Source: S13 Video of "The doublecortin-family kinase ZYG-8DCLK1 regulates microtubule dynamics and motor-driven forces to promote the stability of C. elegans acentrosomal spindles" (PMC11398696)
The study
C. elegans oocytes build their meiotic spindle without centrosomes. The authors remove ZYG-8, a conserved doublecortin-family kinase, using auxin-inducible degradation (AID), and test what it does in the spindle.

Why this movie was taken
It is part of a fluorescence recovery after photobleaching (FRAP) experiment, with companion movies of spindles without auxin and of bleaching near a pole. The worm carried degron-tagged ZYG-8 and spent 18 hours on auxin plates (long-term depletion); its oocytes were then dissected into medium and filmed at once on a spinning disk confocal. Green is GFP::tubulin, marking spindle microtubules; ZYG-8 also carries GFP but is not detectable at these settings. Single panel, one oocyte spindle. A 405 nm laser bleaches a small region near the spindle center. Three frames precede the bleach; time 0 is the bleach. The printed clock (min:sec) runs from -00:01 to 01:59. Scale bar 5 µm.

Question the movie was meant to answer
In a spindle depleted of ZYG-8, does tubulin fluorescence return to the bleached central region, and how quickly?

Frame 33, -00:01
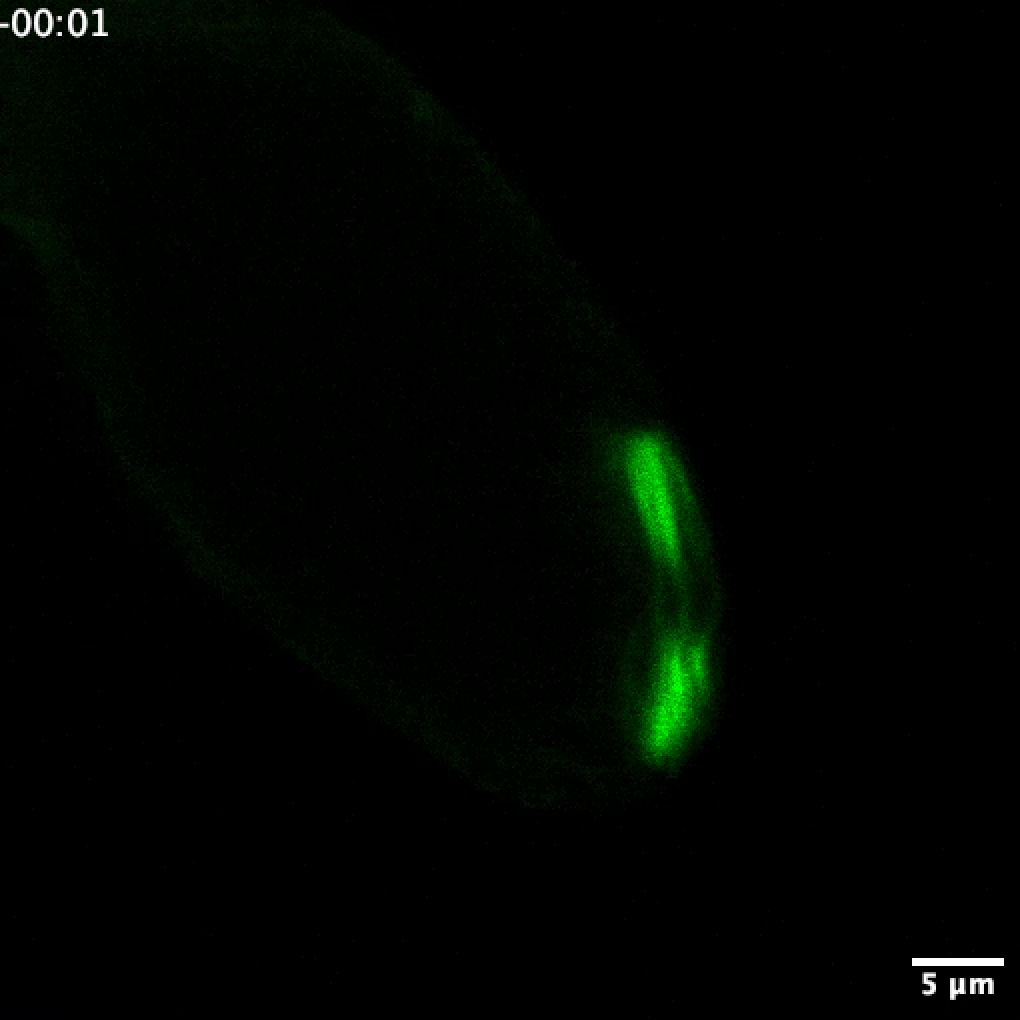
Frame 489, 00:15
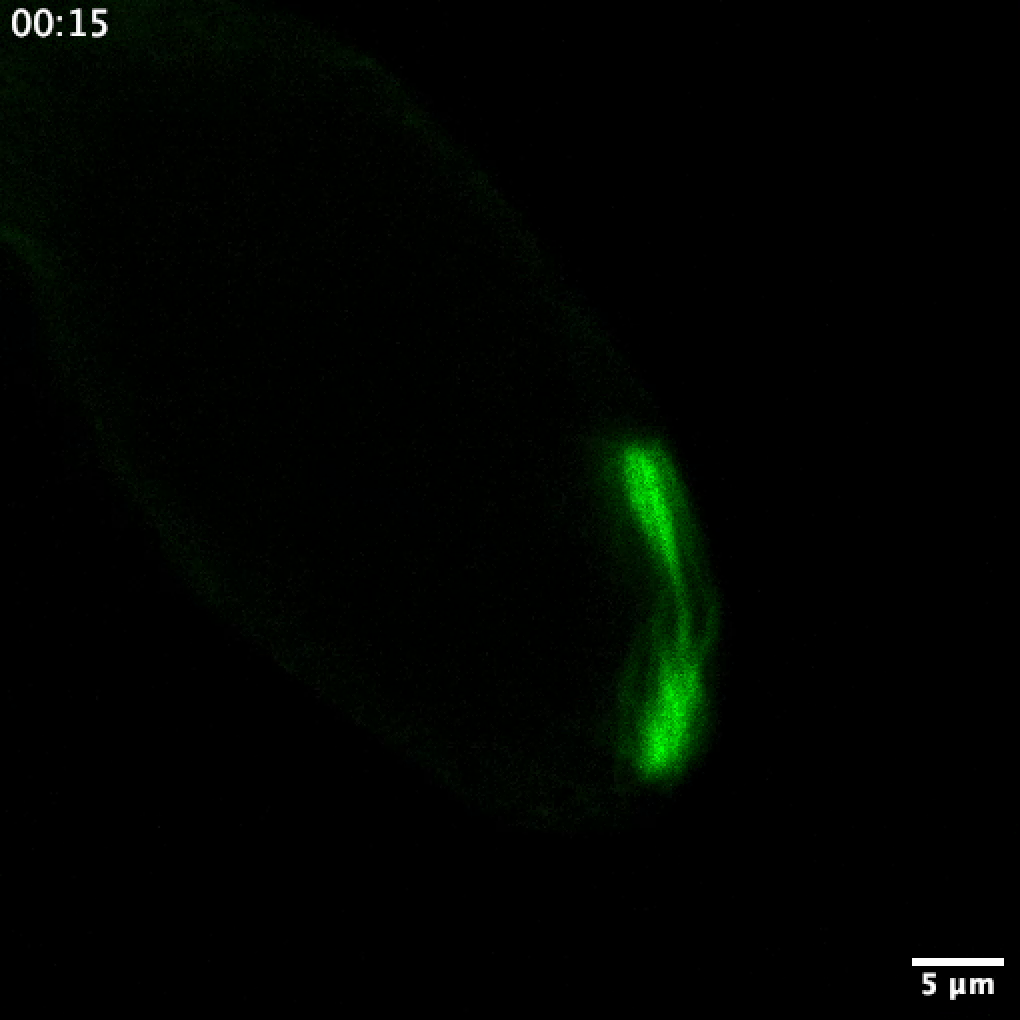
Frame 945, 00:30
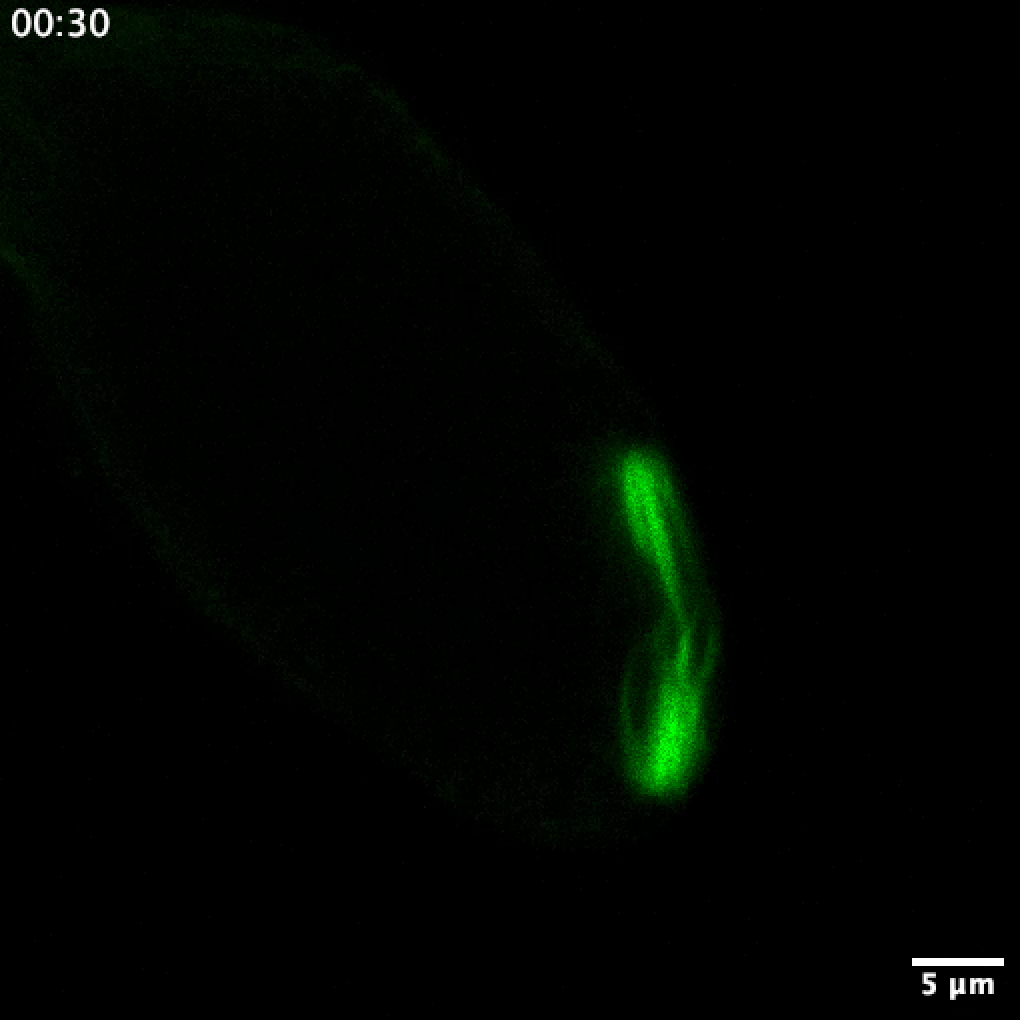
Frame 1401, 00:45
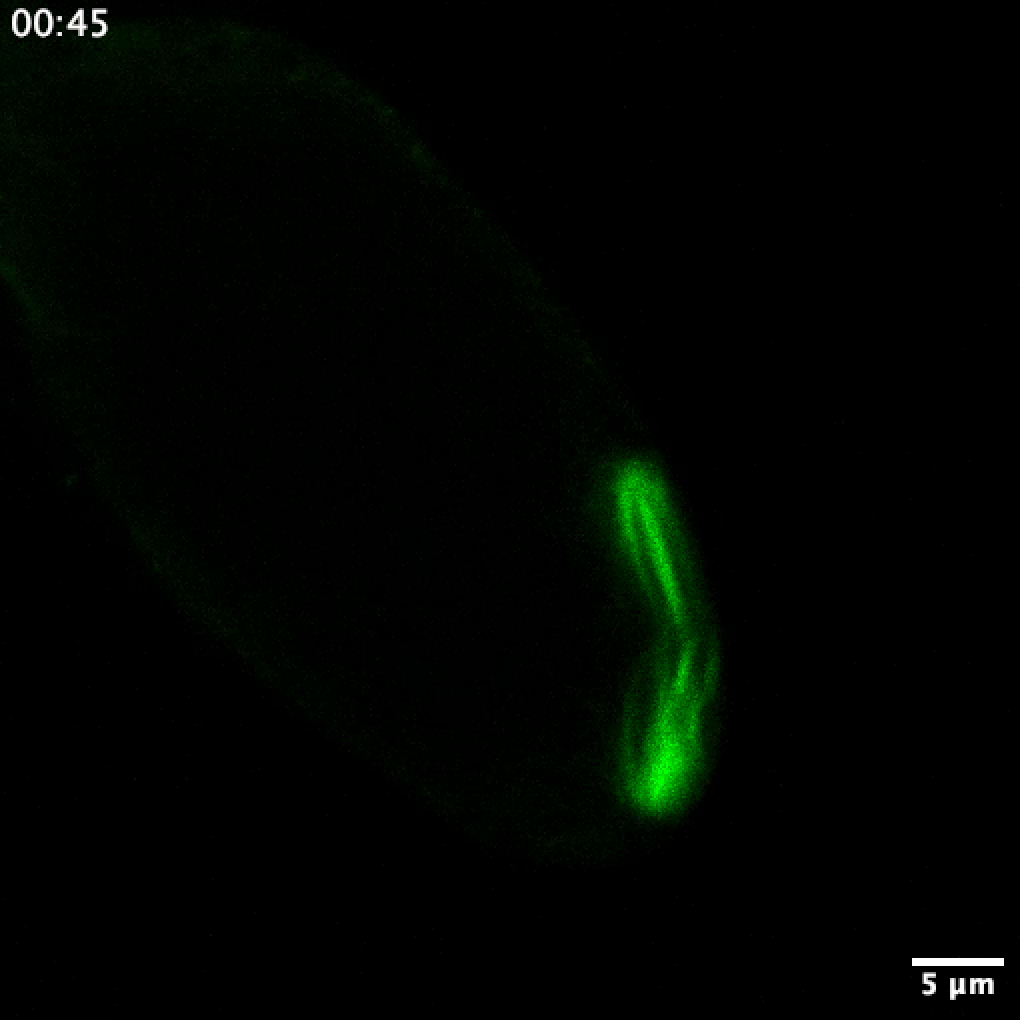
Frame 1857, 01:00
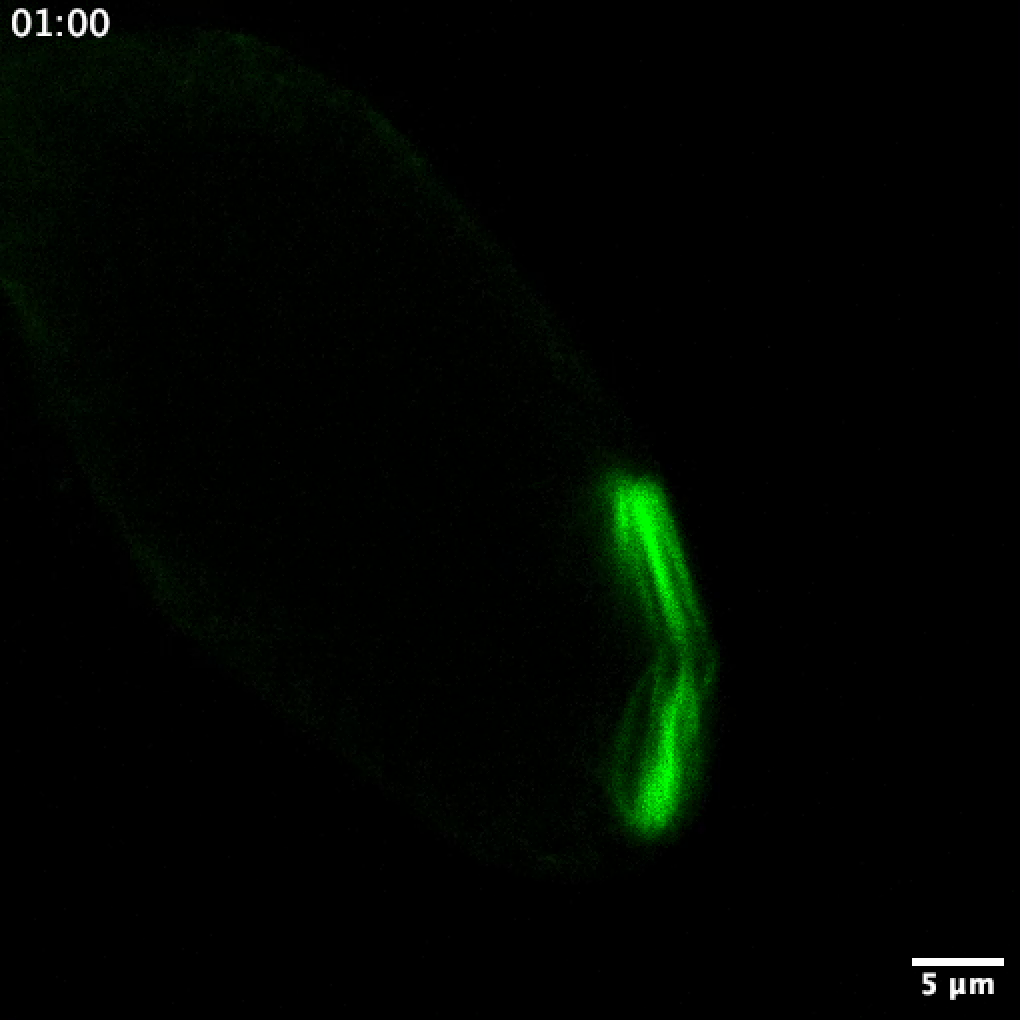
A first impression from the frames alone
The spindle lengthens by almost 3 µm in under two minutes, as the trailing pole lags an oocyte that carries the leading pole with it. Seen: pole-to-pole length rises from about 17.4 to 20.2 µm, fairly steadily until about 1:38, then holds. The pole near the oocyte tip stays at a roughly constant distance from the tip cortex, while the other pole moves less than the cell does. By eye, the oocyte drift also slows in about the last 25 s, near the time elongation stops. Inference: unrestrained outward sliding (KLP-18 or BMK-1) after ZYG-8 loss is the direct reading. The coincidence suggests another: one pole is held at the tip cortex and the other dragged along the lateral cortex, so cell movement or cortical flow could draw the spindle out. Anaphase elongation or a changing tilt are further alternatives. The background does not predict elongation during this short recording.

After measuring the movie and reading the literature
ZYG-8-depleted spindle is still lengthening while filmed
One egg-cell spindle lacking the protein ZYG-8, already very long, grew another 2 to 2.5 micrometres in about 95 seconds and then stopped; its leading pole outran the cell tip, so it was not simply stretched by a pole left behind, although the cell end also stretched.

Spindles in worm oocytes are normally short and steady before anaphase. The paper says losing ZYG-8 makes them too long, through unbalanced outward force, and slows microtubule turnover. S13 was filmed to measure turnover, but the spindle is also changing length.

What could not be tested comes first: no motor was removed, and there is no 3D stack, chromosome label or immobilised cell. The cause therefore stays inferred.

The lengthening itself is seen. Pole to pole it gains 2.2-2.6 µm after the bleach, at 1.6-1.7 µm/min in the first minute, and stops at about 95 s. Length along the bent axis grows too, so the spindle is not just straightening. Part is technical: at 57-61 s the image dims, then brightens with different bundles in view, which I read as a refocus, adding about 0.2-0.3 µm. Tilt as the main cause would need an initial z difference of about 8 µm between two sharp poles (geometry, inference).

The first reader's geometry does not hold as worded. From 2 to 116 s the tip moves 5.6 µm, mid-cell cortex 4.6-4.8, cortex just above the upper pole 4.2, the upper pole 4.3 and the tip-side pole 6.5. The tip-side pole advances on the tip, and the upper pole does not lag its nearest cortex. An outline fit says both poles move out by about 1 µm. But the cortex itself separates by 0.8-1.4 µm along the spindle, and elongation rate follows cell drift and stops when drift slows. Cell deformation may thus contribute substantially.

Across movies, 3 of 3 depleted spindles measured lengthen (S13, S11, S2) and 0 of 3 untreated ones show it sustained (S10, S12, S1), all single examples. S11 gains 0.8-0.9 µm in 57 s while its cortex moves 0-0.6 µm, the one test with little drift. Against a clean split, S12 gains 0.3-0.4 µm late and S1 rises slightly at first.

The source already reports elongation after ZYG-8 removal, live and fixed. The passages read do not mention lengthening during FRAP, although the Fig 7C stills show it. At 17-20 µm this spindle is longer than any in Fig 2D, so anaphase is possible; published work finds ZYG-8 loss slows anaphase B.

Verdict: over-elongation driven mainly inside the spindle is the best reading, at about 0.55, with cell deformation the main rival. It is a new instance of a reported phenotype. Caution: a fixed bleach spot in a moving, lengthening, refocused spindle could blur recovery measurements; I did not measure by how much.

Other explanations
1. Cortical drag or cell deformation as the main driver, about 0.2 (as a contributor, about 0.5). For: cortex separation of 0.8-1.4 µm along the spindle, rate correlation, shared plateau. Against: tip-side pole outruns the tip by about 1 µm, upper pole does not lag its nearest cortex, and S11 lengthens with little drift (1 of 1).

2. Changing tilt or focus as main cause, about 0.1. For: refocus at 57 s, brightness up about 65% after bleach, drifting cell. Against: hiding 11% of length by tilt needs about 27 degrees, about 8 µm of z difference between poles both sharp in one optical section (geometry, inference); the refocus changed length by only about 0.3 µm. Not testable in 3D. Ends curving out of the section could account for some tenths of a micrometre.

3. Anaphase B, about 0.3 (a subtype of the best explanation, not exclusive). For: 17-20 µm exceeds every long-term-depleted fixed spindle in Fig 2D (maximum about 14 µm); thin midzone. Against or open: no chromosome label; PMC10775986 reports that ZYG-8 loss slows anaphase B.

4. Display brightness alone, below 0.05: half-maximum length also rises.

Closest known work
Nearest: PMC11398696 (source, opened by passages and figures). Same: live elongation after acute ZYG-8 loss, longer fixed spindles after long-term loss. Left as new: one long-term-depleted spindle (S13), and less strongly a second (S11), still lengthening during FRAP, and in S13 a plateau that coincides with slowing of the cell.

PMC10775986 (opened by passages): ZYG-8 depletion gives rectangular, unstable metaphase spindles and slower anaphase B; crosslinker-poor spindles bend by a cortical-myosin-dependent force. Same protein and the idea of cortical force on a weak spindle; differs because bending, not lengthening, is attributed to the cortex.

PMC8963883 (opened by passages): acute dynein loss lengthens oocyte spindles; different protein.

PMC10690225 (preprint of the source) and PMC12475937 (kinesin-1 and spindle size): seen in search only.

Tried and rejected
A first multi-movie length script returned no output and was replaced by a check. Outline registration drifted to residuals of 3-5 px late in the movie, so patch tracking was used for displacements; patches along straight edges are weakly constrained along the edge. Cortical kymographs showed spots moving with the cell, at differing speeds, but were too patchy for one number. Half-spindle lengths from the fitted bend are biased by the bleached gap in the first 10 s; only their sum is used. The automatic scale for S1/S2 in a check was wrong (label text, 17 px) and was corrected to 46 px. The tighter S2 threshold in a check broke the spindle into pieces and is not used. In S10 and S11 the bleached pole makes high thresholds unreliable early after bleach, so pre-bleach and end values were compared.

